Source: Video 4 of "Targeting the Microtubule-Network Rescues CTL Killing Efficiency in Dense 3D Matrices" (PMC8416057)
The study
The authors embed primary human cytotoxic T lymphocytes (activated CD8+ T cells) in bovine collagen gels of different densities and examine their migration, nuclear shape and killing of target cells.

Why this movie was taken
It shows nuclei of migrating cells in 2 mg/ml collagen, the lowest of three densities (2, 4, 5 mg/ml). No inhibitor is mentioned. Histone 2B-GFP labels the nucleus (green); LifeAct-mRuby labels actin (red). Light-sheet microscopy, 20× objective, 37°C, one image every 30 s for about 30 min, shown as a 3D view in a gridded box. The nucleus was tracked by surface tracking in Imaris; the track line is coloured by speed (0.01 to 0.3 µm/s, violet slow, red fast). Clock at bottom right; scale bar 10 µm.

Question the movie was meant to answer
What do the shape of the nucleus and the speed of the cell do over time in this gel, and are they related?

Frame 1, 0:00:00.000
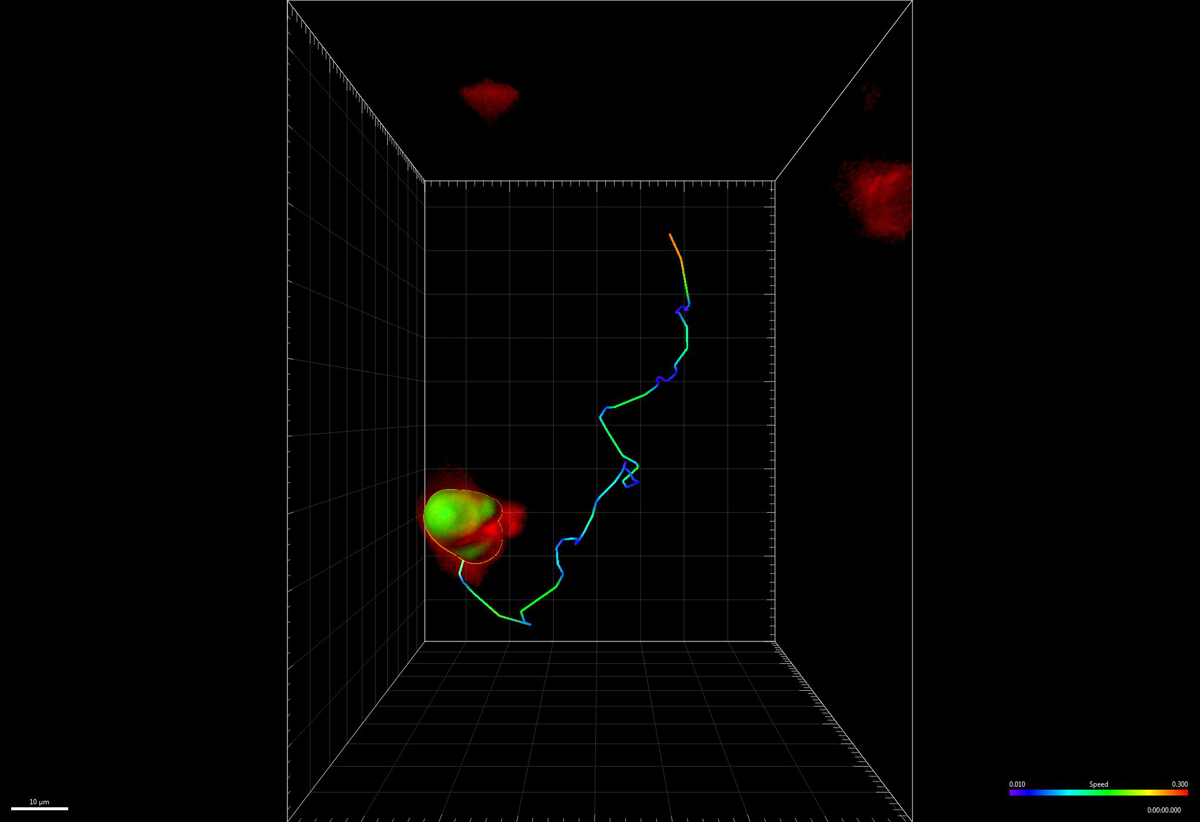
A human cytotoxic T lymphocyte is about to crawl through a loose collagen mesh, as these cells do in tissue when searching for targets. T cells in 3D matrices generally move in an amoeboid way: actin polymerisation pushes the front into gaps between fibres, and actomyosin contraction brings up the rear. The nucleus is the largest and stiffest part of the cell, so it usually limits passage through pores narrower than itself. Histone 2B-GFP reports the shape of the chromatin, and LifeAct-mRuby shows where F-actin gathers. The experiment asks whether nuclear deformation and speed go together in the lowest collagen density, where pores should be widest; the fibres themselves are unlabelled.

At time zero the nucleus is already not a sphere: its outline is egg-shaped with a small notch on one flank, and F-actin is densest beside that notch. An F-actin band also lies over the nucleus and seems to cut it into a large lobe and a smaller one, so the cleft looks deeper than the outline supports. The notch could be local squeezing by fibres or cortex, or simply the natural shape of an activated T cell nucleus. The whole coming path is already drawn, and it alternates short, slow, tangled pauses with straighter, faster runs, the fastest at its far end. Whether nuclear shape follows that rhythm cannot be judged yet.

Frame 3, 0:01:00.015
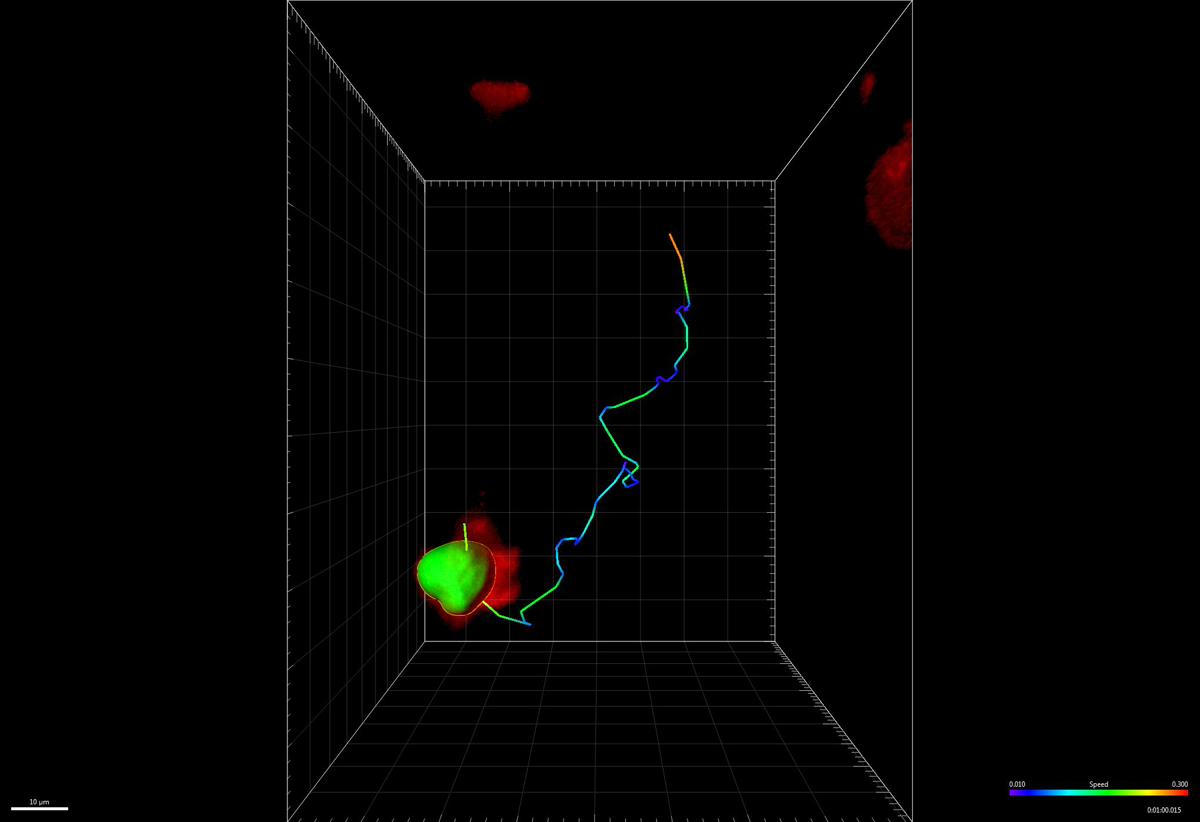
The T cell is moving its nucleus forward, possibly through a gap, and the nucleus changes shape as it goes. Half a minute in, the chromatin is drawn out along the direction of travel, with a large rear lobe and a leading lobe behind a notch on one side. On the other side F-actin covers the nucleus and its outline is nearly straight, so this is not a waist all the way round. By one minute the nucleus has gathered into one compact, blunt body about 9 µm farther on, having covered about 4.5 µm in each half minute. This could be a nucleus entering a gap lobe by lobe and recoiling once through, and makes a fixed lobed shape less likely, but pressure from the dense cortex on one flank or rotation could also explain it.

F-actin remains sparse ahead of the nucleus and dense along one flank, with a fainter trail behind. The trail probably marks a contracting rear. The flank actin faces the side toward which the path soon bends, so it may be a new protrusion. One such episode cannot yet establish a link between shape and speed.

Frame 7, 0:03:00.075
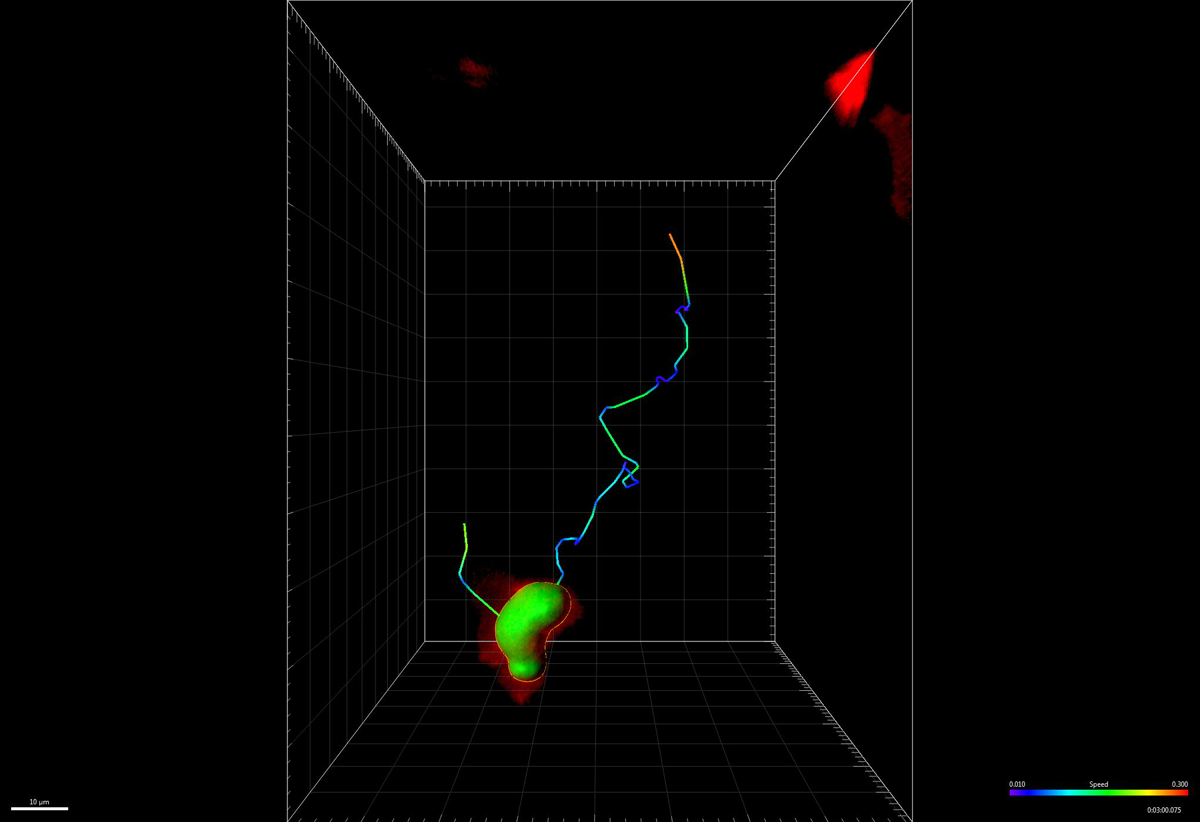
The T cell pauses, turns and sets off again, and its nucleus deforms as it restarts. For about a minute the nucleus stays compact and egg-shaped and advances only 2 to 3 µm. Then it covers roughly 6 to 7 µm per half minute toward the flank that was rich in F-actin, which supports reading that actin as a new protrusion.

At the restart, the chromatin splits into a rear lobe and two forward arms. Half a minute later it is a bean, notched on its forward side, with one arm enlarged toward the coming path and the other reduced to a knob. The nucleus has probably draped around a fibre or entered two gaps, and now shifts its bulk into one. In other leukocytes, the nucleus helps choose the wider pore in this way. Rotation may add to the change.

F-actin now lies mainly behind and beside the nucleus, as expected if rear contraction pushes it. Here the round nucleus was slow and the lobed one faster, so deformation is accompanying movement rather than simply stalling it.

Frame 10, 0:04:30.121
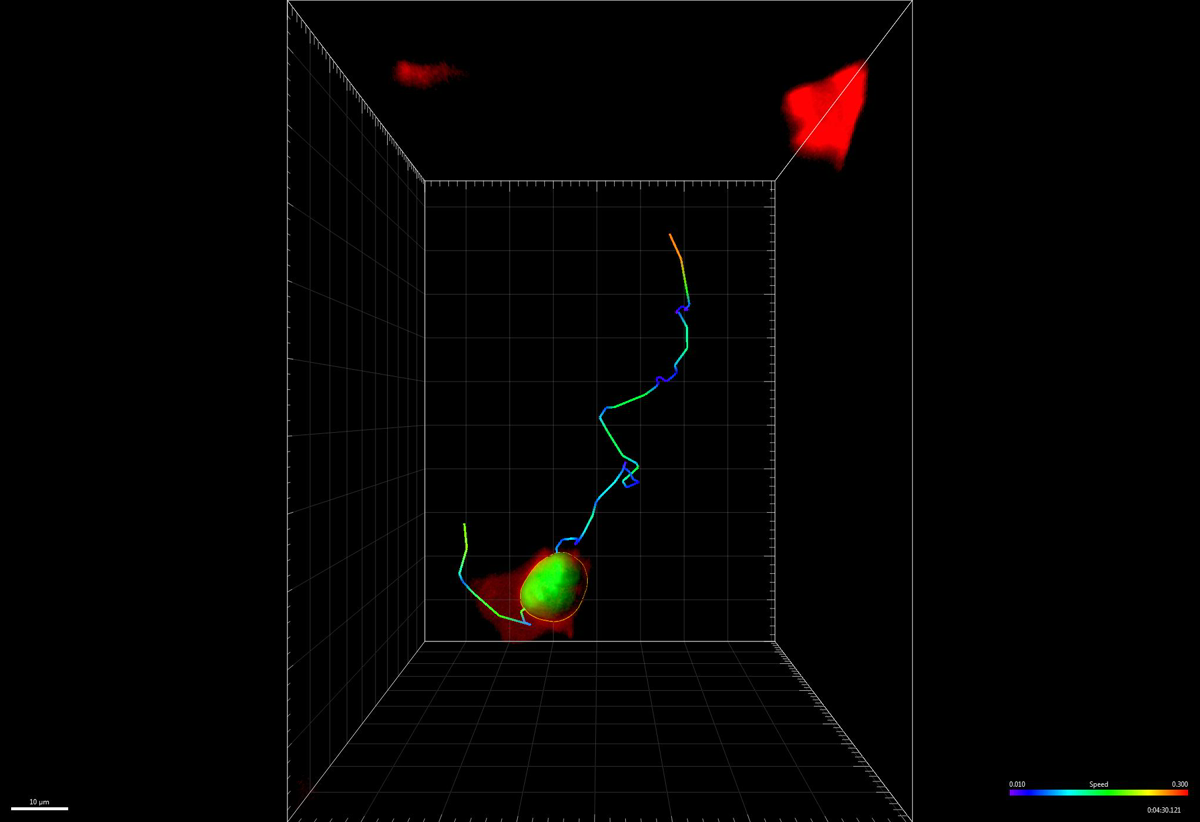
The T cell stalls for about a minute, then carries its nucleus forward in one step, probably through another narrow gap. First the reduced knob is absorbed and the chromatin becomes a smooth oval, suggesting that the cell has abandoned that side, though rotation could contribute. The nucleus drifts only 1 to 2 µm per half minute, slightly sideways and back. Next it sends a small lobe along the coming path while its bulk stays behind. In the last half minute the whole nucleus follows, about 7 µm, and is compact again.

F-actin gathers in tapering extensions behind and beside the nucleus during the stall, then forms a broad trailing region after the step, with only a thin rim ahead. This fits contraction from the rear driving the nucleus, although LifeAct does not report myosin force.

The sequence repeats the first passage, but refines the last note: the nucleus can be slow whether smooth or lobed. Narrowing may precede the fast step, so instantaneous shape and speed need not match.

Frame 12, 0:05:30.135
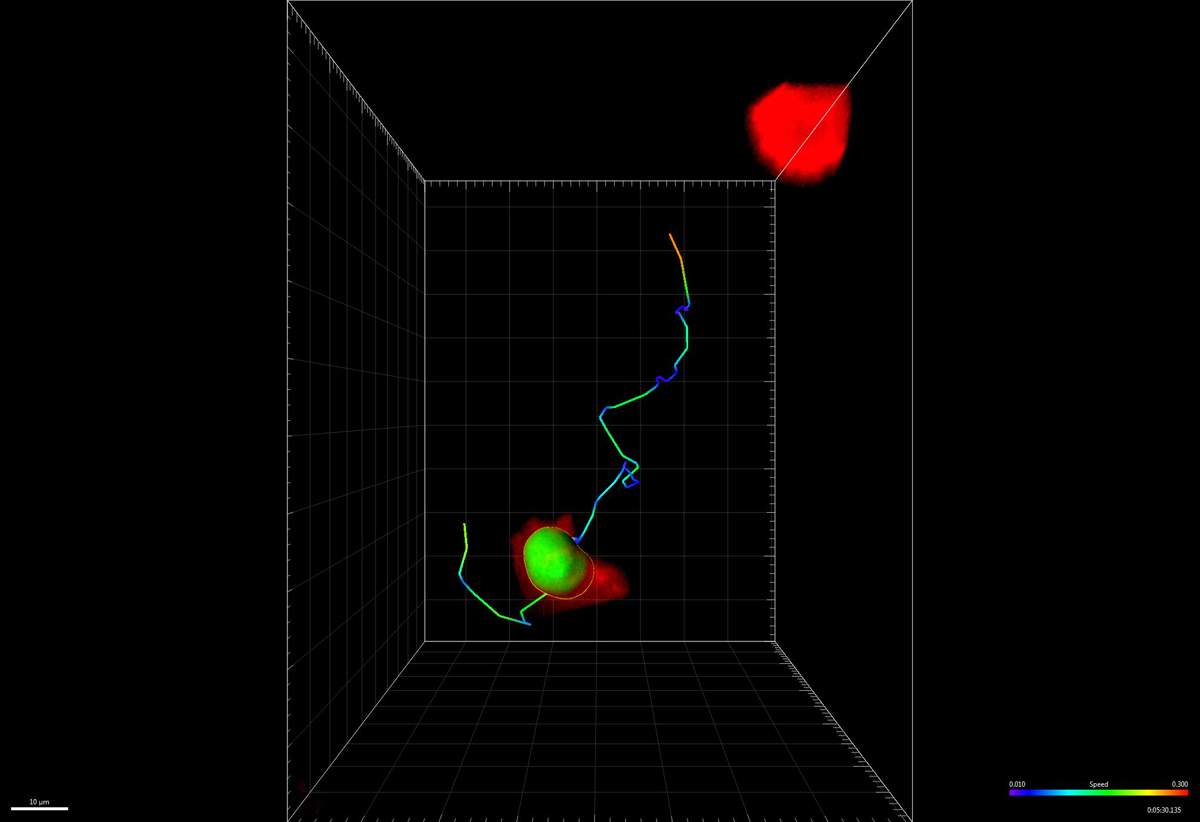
The T cell slows after its step and reorganises its cortex, probably testing new directions before committing to one. The nucleus creeps forward about 3, then 2 µm per half minute, well below the last step. The broad F-actin region behind it shrinks, consistent with the rear being drawn in. Meanwhile, the cell extends a blunt F-actin protrusion ahead and to one side, then replaces it with several short bumps, while a larger F-actin-rich extension grows from the opposite rear flank. The nucleus edges toward the first protrusion, but that protrusion is gone within half a minute and the path later bends to the other side, so it was probably a probe that only briefly guided the cell. The rear extension could be a new tail or another side protrusion.

The nucleus broadens into a rounded triangle, then becomes a tilted oval with its long axis swung round. Cortical forces may be turning it, or pressing on it from changing sides. The change is mild and has no deep waist, so this slow phase needs no tight squeeze: repolarisation alone could explain it. This again separates speed from instantaneous nuclear shape.

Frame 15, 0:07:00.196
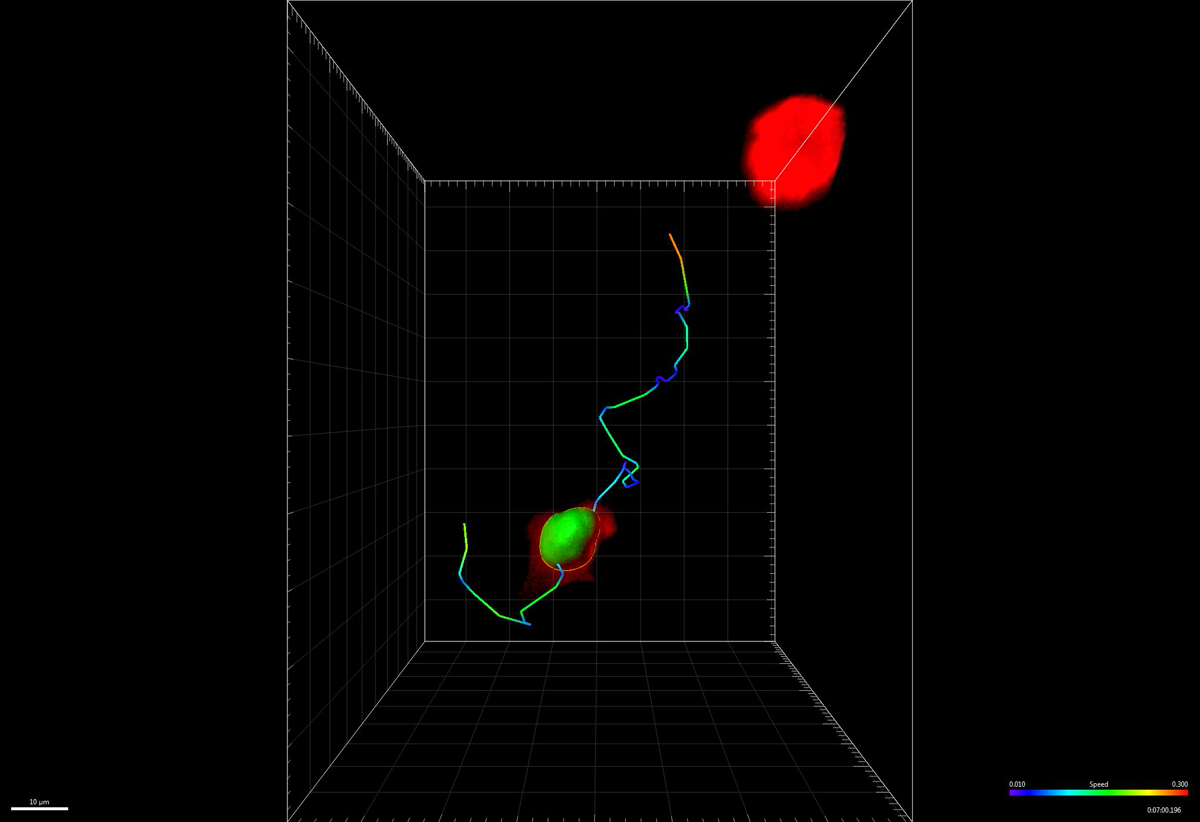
The T cell begins to turn, and its nucleus leads with a small lobe that is then absorbed. By 6:00 the chromatin has pushed out a rounded knob on its forward side, set off by a shallow neck. Half a minute later the knob has broadened into the main body, and by 7:00 the nucleus is a smooth oval lying roughly along the path. The knob probably entered a gap that then let the bulk follow, though a brief chromatin bulge under cortical pressure, or rotation, could look similar.

The large F-actin extension at the rear flank is gone by 6:00, so it was a transient side protrusion rather than a lasting tail. F-actin now trails broadly behind, while a small protrusion forms beside the nuclear front, facing the coming path.

The nucleus advances only about 3, 2 and then 1 to 2 µm per half minute. A leading lobe therefore need not precede a fast step, which weakens my earlier suggestion.

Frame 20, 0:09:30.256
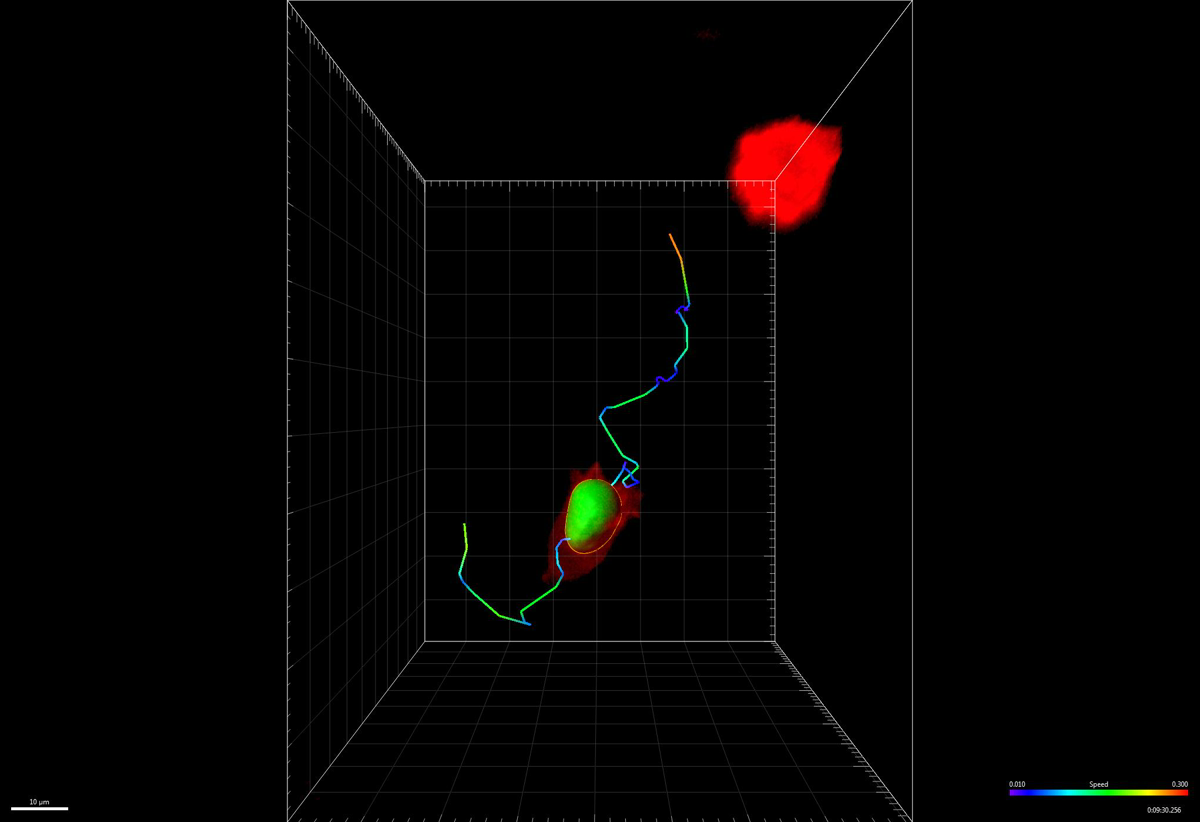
The T cell stalls, loses its front-rear axis, then repolarises and moves off. At first it looks committed: by 7:30 the forward F-actin protrusion has grown and a tapered tail points backward. Yet the nucleus barely moves and slips back about 1.5 µm by 8:00, when the tail has gone and F-actin surrounds a rounder nucleus with short bumps. Half a minute later a pointed extension probes from one flank. The front seen at 7:30 therefore did not carry the nucleus, although the cell does eventually go that way.

From 9:00 the cell extends F-actin points forward and to one side, and by 9:30 it again trails a tapered rear. The nucleus advances about 2, then 3 to 4 µm per half minute, and elongates along the path with a narrower rear end. Rear contraction or confinement could stretch it this way; the unlabelled fibres leave that open.

Here slow means rounder and faster means longer, but no waist forms. The stall probably reflects unstable polarity more than a trapped nucleus, since the nucleus shows no sign of being squeezed while it waits.

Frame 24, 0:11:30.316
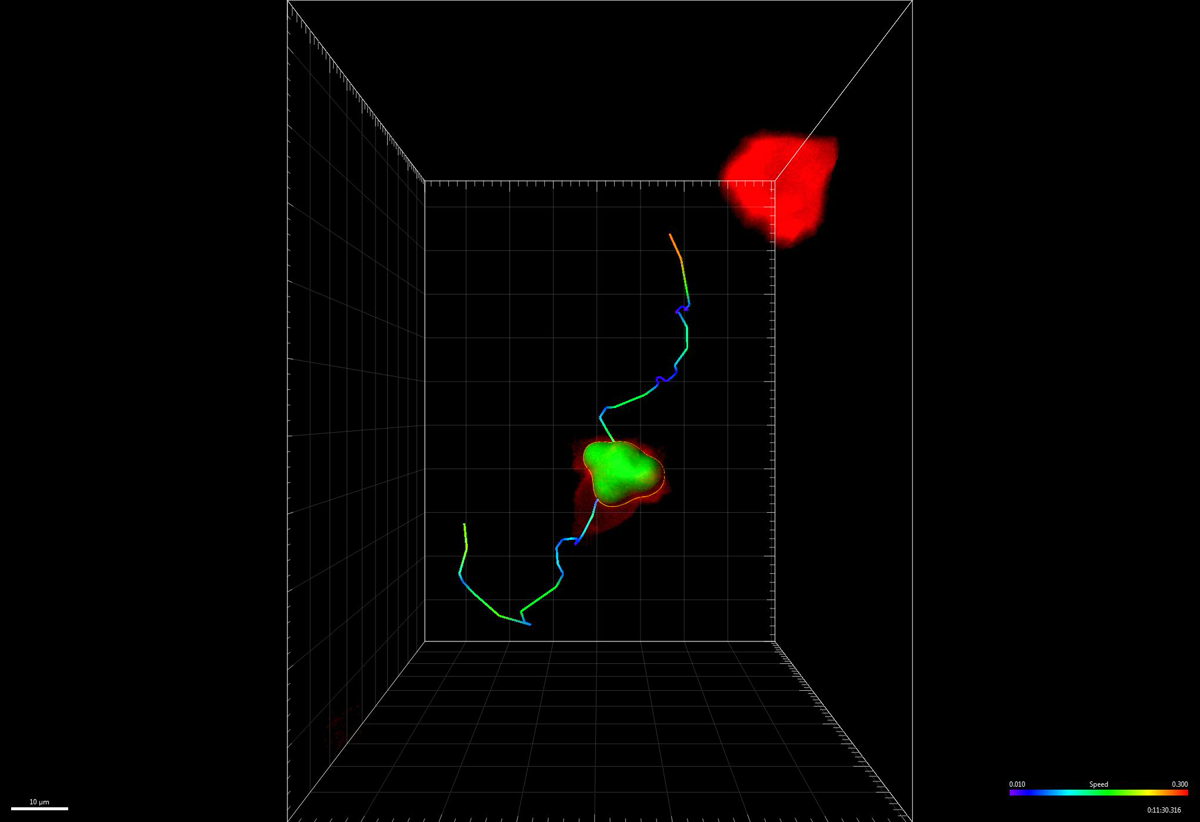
The T cell pushes its nucleus against what is probably a fork in the collagen, and the chromatin branches as the cell slows. At 10:00 the nucleus is still a smooth egg with F-actin ahead and behind. By 10:30 a small forward lobe rises while F-actin bumps appear on both flanks. At 11:00 the nucleus is long, with two forward lobes separated by a notch and a narrower rear. Half a minute later it has shortened into a three-lobed triangle, spread across the path, with F-actin trailing broadly from one rear flank.

This resembles the two-armed nucleus seen earlier, so the nucleus may again be draped around a fibre, with rear contraction pressing it forward. Uneven cortical pressure or rotation could contribute.

The nucleus advances about 2, 1 to 2, 4, then 2 µm per half minute. The fastest step again comes with elongation, but the most lobed shape is slow, so my "slow means rounder" does not hold beyond that episode. Unlike the last stall, this slowing could involve an obstacle.

